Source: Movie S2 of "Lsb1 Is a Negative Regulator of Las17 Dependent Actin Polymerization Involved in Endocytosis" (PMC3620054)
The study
The authors examine two homologous SH3-domain proteins of Saccharomyces cerevisiae, Lsb1 and Lsb2 (Pin3), identified earlier as binding partners of Las17, the only yeast WASP homolog. They use biochemistry and live imaging to ask what the two proteins do in relation to actin and endocytosis.

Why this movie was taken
To follow Lsb2 at its native expression level in living cells. Lsb2 carries a C-terminal triple GFP (green), integrated at its own locus and under its own promoter in an otherwise wild-type strain (BY4741); three GFP copies were used because a single GFP was dim. Cells were stained for 10 min at 30°C with FM4-64 (red), a lipophilic dye used to follow endocytic uptake, washed twice, and filmed in SC-his medium 10 min after dye uptake. One panel, two-colour overlay, epifluorescence, 100x objective. Images 20 s apart; 10 frames, so about 3 min if none is repeated; display 2 frames per second. No clock or scale bar; pixel size not given.

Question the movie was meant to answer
Where is the Lsb2-3xGFP signal in the cells, does it change over time, and how is the FM4-64 dye distributed?

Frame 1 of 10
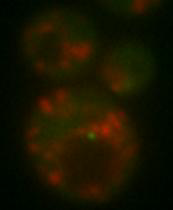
These budding yeast cells are carrying membrane from their surface inward. In yeast generally, Las17 switches on Arp2/3 at cortical patches, and the branched actin it builds drives the plasma membrane inward into vesicles, which pass through endosomes to the vacuole. Lsb2 binds Las17 through its SH3 domain, so it could act at the cortex, on later compartments, or elsewhere. Lsb2-3xGFP at native level tests where it resides, while FM4-64, which enters with endocytosed membrane, marks how far that membrane has travelled.

Here the dye is already well inside. In the large cell it fills many discrete bodies, most likely endosomes, some near the periphery and a cluster beside a big dark compartment, about half the cell's width, that is probably the vacuole. Its edge is only weakly and unevenly stained, so either much of the dye is still in transit or this compartment is not the vacuole; the nucleus would probably also exclude so large a triple-GFP fusion.

Most Lsb2 is spread faintly through the cytoplasm and left out of the dark compartment, but the large cell gathers some into a single compact punctum at that compartment's margin. The punctum lies against the endosome cluster without clearly merging with it, and well away from the cortex where actin patches form. It might be a site on an endosome or a protein assembly; one focal plane cannot say. The smaller neighbour holds a weaker, blurred Lsb2 concentration beside its dye, near the large cell. Dye bleed-through is an unlikely source, because much brighter dye bodies in the large cell show almost no matching Lsb2 signal. The other neighbour shows only diffuse Lsb2.

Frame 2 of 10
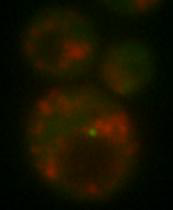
The large cell keeps its Lsb2 assembly together for at least 20 s. The single punctum is still at the vacuole's margin, has moved less than its own width toward the cytoplasm, and is at least as bright as before. A freely diffusing cluster of this size would probably have wandered farther, so it may be tethered or crowded in by the vacuole and endosomes. Twenty seconds is too short to exclude a transient actin structure, since cortical patches in yeast last tens of seconds.

The dye-filled endosomes are more mobile. Bodies near the periphery shift or change shape, and those in the cluster beside the punctum now blur into a broader mass, through crowding, fusion or movement out of focus. Lsb2 still abuts this mass, and its slightly more mixed signal could be optical overlap rather than shared membrane. The vacuole's edge has gained no clear dye, so delivery there is not evident. The smaller neighbour keeps its weak Lsb2 concentration in the same place beside its dye, and the other neighbour still shows only diffuse Lsb2.

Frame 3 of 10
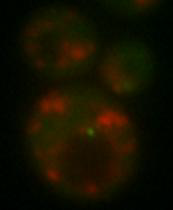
The Lsb2 assembly and the nearby endosome cluster have come apart, so the two are probably not parts of one rigid structure. The dye-filled bodies have drawn together into a more compact mass, through clustering, fusion or a change of focus, and now lie farther from the vacuole, while the Lsb2 punctum has stayed at the vacuole's margin and shifted only slightly, without following them. This weakens my idea that the endosomes were crowding it in; tethering at or near the vacuole fits better. Weak dye still touches the punctum's cytoplasmic side, so a small endosome there remains possible.

If this is the same punctum throughout, it has now lasted at least 40 s, longer than Las17 (about 30 s) or Vrp1 (about 20 s) at yeast endocytic sites (PMC10011730). With its deep position, that makes an ordinary cortical patch less likely. Elsewhere, two peripheral endosomes have come side by side. The smaller neighbour still holds its weak, blurred Lsb2 concentration beside its dye, so that concentration is also lasting. The vacuole's edge remains poorly stained.

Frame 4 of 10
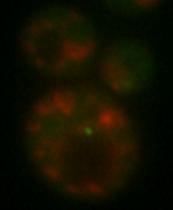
The large cell keeps its Lsb2 assembly in place while its endosomes rearrange around it. The punctum has moved only a fraction of its width along the vacuole's margin and has lasted at least 60 s. That further supports a confined, long-lived assembly over a single cortical actin patch, though actin is not labelled here and the tether, if there is one, is unseen.

The endosome mass has kept one intense body while its outer arm has dimmed. The paired peripheral endosomes have become a looser, irregular group reaching inward, and a second body has appeared beside the one at the far side of the vacuole. Because the punctum stays sharp, a large focus shift is unlikely, so bodies probably moved in and out of the plane; in yeast, actin cables can help drive such movement.

The weak dye on the punctum's cytoplasmic side has kept its strength relative to the rest of the cell, whose dye is dimming overall, so contact with a poorly labelled compartment remains possible. The smaller neighbour's weak Lsb2 concentration persists in the same place, so it may be a real, out-of-focus assembly. The vacuole's edge has gained no clear dye.

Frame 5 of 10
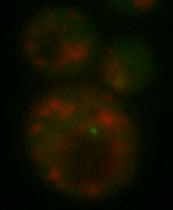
The large cell's Lsb2 assembly is mobile but confined. It slid sideways along the vacuole's margin by most of its own width, its largest step so far, and has now lasted at least 80 s. That fits a loose attachment or a crowded space beside the vacuole better than a fixed anchor. It also lost about a fifth of its brightness above the cytoplasm in this step, while the diffuse cytoplasmic Lsb2 barely dimmed. A small focus change or loss of Lsb2 could each explain that.

The weak dye beside it seems to have stayed behind, leaving a gap, so the two are probably separate structures. The step brought Lsb2 nearer the intense endosome, but they have not merged.

The peripheral endosomes now resolve into an arc of several bodies, while the pair at the vacuole's far side has blurred into one. In the smaller neighbour, the weak Lsb2 concentration now overlaps dye, perhaps by moving toward it; out-of-focus overlap is equally possible. The vacuole's edge still shows no clear gain of dye.

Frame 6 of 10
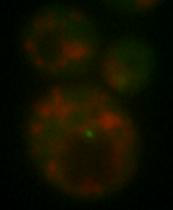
The large cell's Lsb2 assembly has turned back, so its last step was part of a back-and-forth movement and not steady travel toward the intense endosome. The punctum moved about as far as in the previous interval, back toward its earlier position and slightly toward the vacuole, and remains at the vacuole's margin after at least 100 s. Such reversal fits confined jiggling on a loose tether or in a crowded space better than directed transport, though two steps are little to judge by. Returning did not restore the brightness it lost in the previous step, so that dimming was more than momentary.

The weak dye beside the punctum is close to it again, apparently because Lsb2 returned while the dye stayed put. That makes their contact look incidental, but transient docking is possible.

The intense endosome has broadened, and the peripheral arc has rearranged with an arm reaching toward the cortex; movement through the focal plane could explain both. In the smaller neighbour, the Lsb2 concentration is as strong as before but no longer centred on dye. The vacuole's edge still shows no clear gain of dye.

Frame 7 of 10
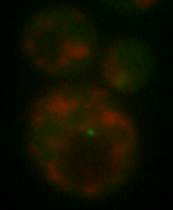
The large cell holds its Lsb2 assembly at the vacuole's margin for at least 120 s while the dye-filled endosomes keep reorganising. The punctum stepped only a fraction of its width, sideways along the margin toward the intense endosome. This small step adds to the picture of confined wandering. Its brightness matches 20 s ago but is about a fifth below the start, whereas diffuse cytoplasmic Lsb2 has lost under a tenth. Bleaching of slowly replaced molecules, a slight focus change or net loss of Lsb2 could each explain that difference.

The weak dye beside the punctum is not clearly changed relative to the cell's overall dye, so a poorly labelled compartment there remains possible. The peripheral arc has gathered into one broader mass and lost its arm toward the cortex. The intense endosome now trails along the cell's edge, and a body beside the vacuole has lengthened; clustering, fusion or focal drift could each explain this. The vacuole still lacks a continuous stained rim.

In the smaller neighbour, the weak Lsb2 concentration persists and again overlaps dye more closely.

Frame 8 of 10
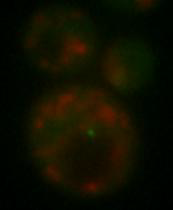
The large cell's endosomes have spread apart again while its Lsb2 assembly barely moved. The broad peripheral mass has given way to an elongated body nearer the cortex, a dimmer patch and a compact body farther round the periphery. The intense endosome has rounded up, leaving a separate small body where its trail had been. Such quick reversal suggests that the masses I saw 20 s ago were mostly crowded or overlapping endosomes rather than stable fusion products, though fission or movement through the focal plane could look the same.

The Lsb2 punctum has now lasted at least 140 s and shifted only slightly at the vacuole's margin, so it does not follow the endosomes' rearrangement. Weak dye still lies on its cytoplasmic side, at much the same share of the cell's dye as before, so it neither supports nor excludes docking on a poorly labelled compartment. In the smaller neighbour, the mixed Lsb2 and dye signal is broader and weaker, within its earlier variation. The vacuole still has no continuous stained rim.

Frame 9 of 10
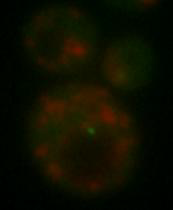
The large cell's dye-carrying compartments differ in how much they move: those on one side of the periphery keep reorganising, while the intense endosome and its small companion hold nearly still. The elongated body near the cortex is gone and a broader mass lies farther round the periphery. A faint streak beyond it has become a compact body close to the cortex, by gathering or by coming into focus. The steadier bodies could be larger, later endosomes or less tied to actin-based movement, but that is a guess. Some dye-filled bodies may also be trans-Golgi, which FM4-64 can reach in yeast.

The Lsb2 assembly holds its place in the cell, still at the vacuole's margin after at least 160 s; its small apparent step is shared by the whole cell, which is drifting. Weak dye persists beside it without merging.

The vacuole still lacks a continuous stained rim. In other wild-type yeast FM4-64 moves from the surface to the vacuole within about 20 min (PMC6858330), and these cells are still near that time, so delivery may simply be incomplete.

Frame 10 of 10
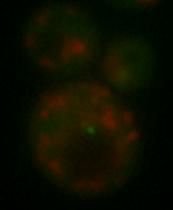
The large cell ends the film with its Lsb2 assembly still at the vacuole's margin, barely moved after at least 180 s, while dye-filled endosomes regroup on both sides of the cell. The intense endosome lengthens inward, its small companion moves outward, and a compact body appears near the cortex beside them. So my contrast between steady and mobile bodies in the last note does not hold: both groups move, though some of this could be travel through the focal plane.

The punctum now stands out by about a third less than at the start, more than the roughly one-eighth lost by diffuse Lsb2, so it persists but has dimmed. The weak dye beside it has faded only in step with the rest of the cell's dye. Residence on a strongly FM4-64-filled endosome therefore looks unlikely, but a poorly labelled compartment is still possible. Lsb2's persistence and confinement also fit a tethered or crowded protein assembly. Its function, and any link to Las17 or actin, remain untested here.

The smaller neighbour keeps its weak Lsb2 concentration beside dye. The vacuole still has no continuous stained rim, so much of the dye appears to remain in endosomes.

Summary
In yeast, actin assembly at cortical patches, driven by Las17 and Arp2/3, pulls plasma membrane inward into vesicles that pass through endosomes to the vacuole. FM4-64 travels with this membrane. At 0 s the dye already filled many bodies, probably endosomes and perhaps some trans-Golgi. Through 180 s these gathered, spread and changed shape within single 20 s intervals, though clustering, fusion and movement through focus cannot be separated. The large cell's dye dimmed by about 40%, probably mostly by bleaching. No rim formed round the dark compartment even relative to that dimming.

Lsb2 can bind Las17, yet most of it stayed diffuse in the cytoplasm. The large cell held one compact Lsb2 punctum at the margin of its presumed vacuole for the whole film. The punctum abutted dye-filled bodies at 0 s, was separate from the main cluster by 40 s, slid sideways at 80 s and returned by 100 s, then made only small steps. After allowing for drift of the whole cell, it wandered within about its own width, some 5% of the cell's diameter, and did not follow the endosomes. The smaller neighbour held a weaker, blurred Lsb2 concentration throughout.

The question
The movie answers partly. Lsb2-3xGFP is mostly diffuse and excluded from the presumed vacuole, with one clear punctum in the large cell and a weak concentration in the smaller neighbour, both present in all ten frames. The punctum jiggles locally and dims by about a third, against roughly one-eighth for diffuse Lsb2; bleaching, focus and net loss cannot be separated. FM4-64 lies in many discrete, shifting bodies, with only weak, uneven staining at the dark compartment's edge. Frame 1 shows Lsb2 touching dye; frames 3, 8 and 10 show it apart from the main dye-filled bodies, so stable residence on a strongly labelled endosome is unlikely. Weak dye stays beside it throughout, so a poorly labelled compartment is not excluded. One plane and few cells cannot show how common the punctum is, and brief, dim cortical Lsb2 could be missed. Actin and Las17 were not labelled, so function remains untested.

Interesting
1. The Lsb2 punctum is single and long-lived. Lsb2 can form aggregates and a metastable prion in yeast (PMC10218661), and amyloids collect at the IPOD, a perivacuolar site beside the autophagy assembly site (PMC5045159). The punctum might be such a deposit, or be promoted by the triple GFP. Persistence is well supported; identity is a guess. Test with Hsp104, Rnq1 and Atg8 markers, FRAP, and a single monomeric tag.

2. The punctum wanders within a small region, including one reversal (80–100 s), while nearby endosomes rearrange. In the companion Lsb1 film, puncta at the same interval change position much farther, some by about half a cell width, although they cannot be followed individually with certainty. So Lsb2's confinement is not a general feature of such puncta. It may be tethered or trapped by crowding; I am moderately sure of the confinement, unsure of its cause. The dark compartment lacks a dye rim, so the nucleus is not ruled out as its neighbour. Test by fast 3D tracking with Vph1, a nuclear marker and Abp1, with and without latrunculin A.

3. Only one cell shows a sharp punctum; the smaller neighbour's concentration is weaker and blurred, but lasting. It is unlikely to be dye bleed-through, because brighter dye bodies in the large cell give almost no Lsb2 signal. It could be a similar assembly out of focus, or cells may differ. I have low confidence which. Test with z-stacks of many cells, sorted by age.

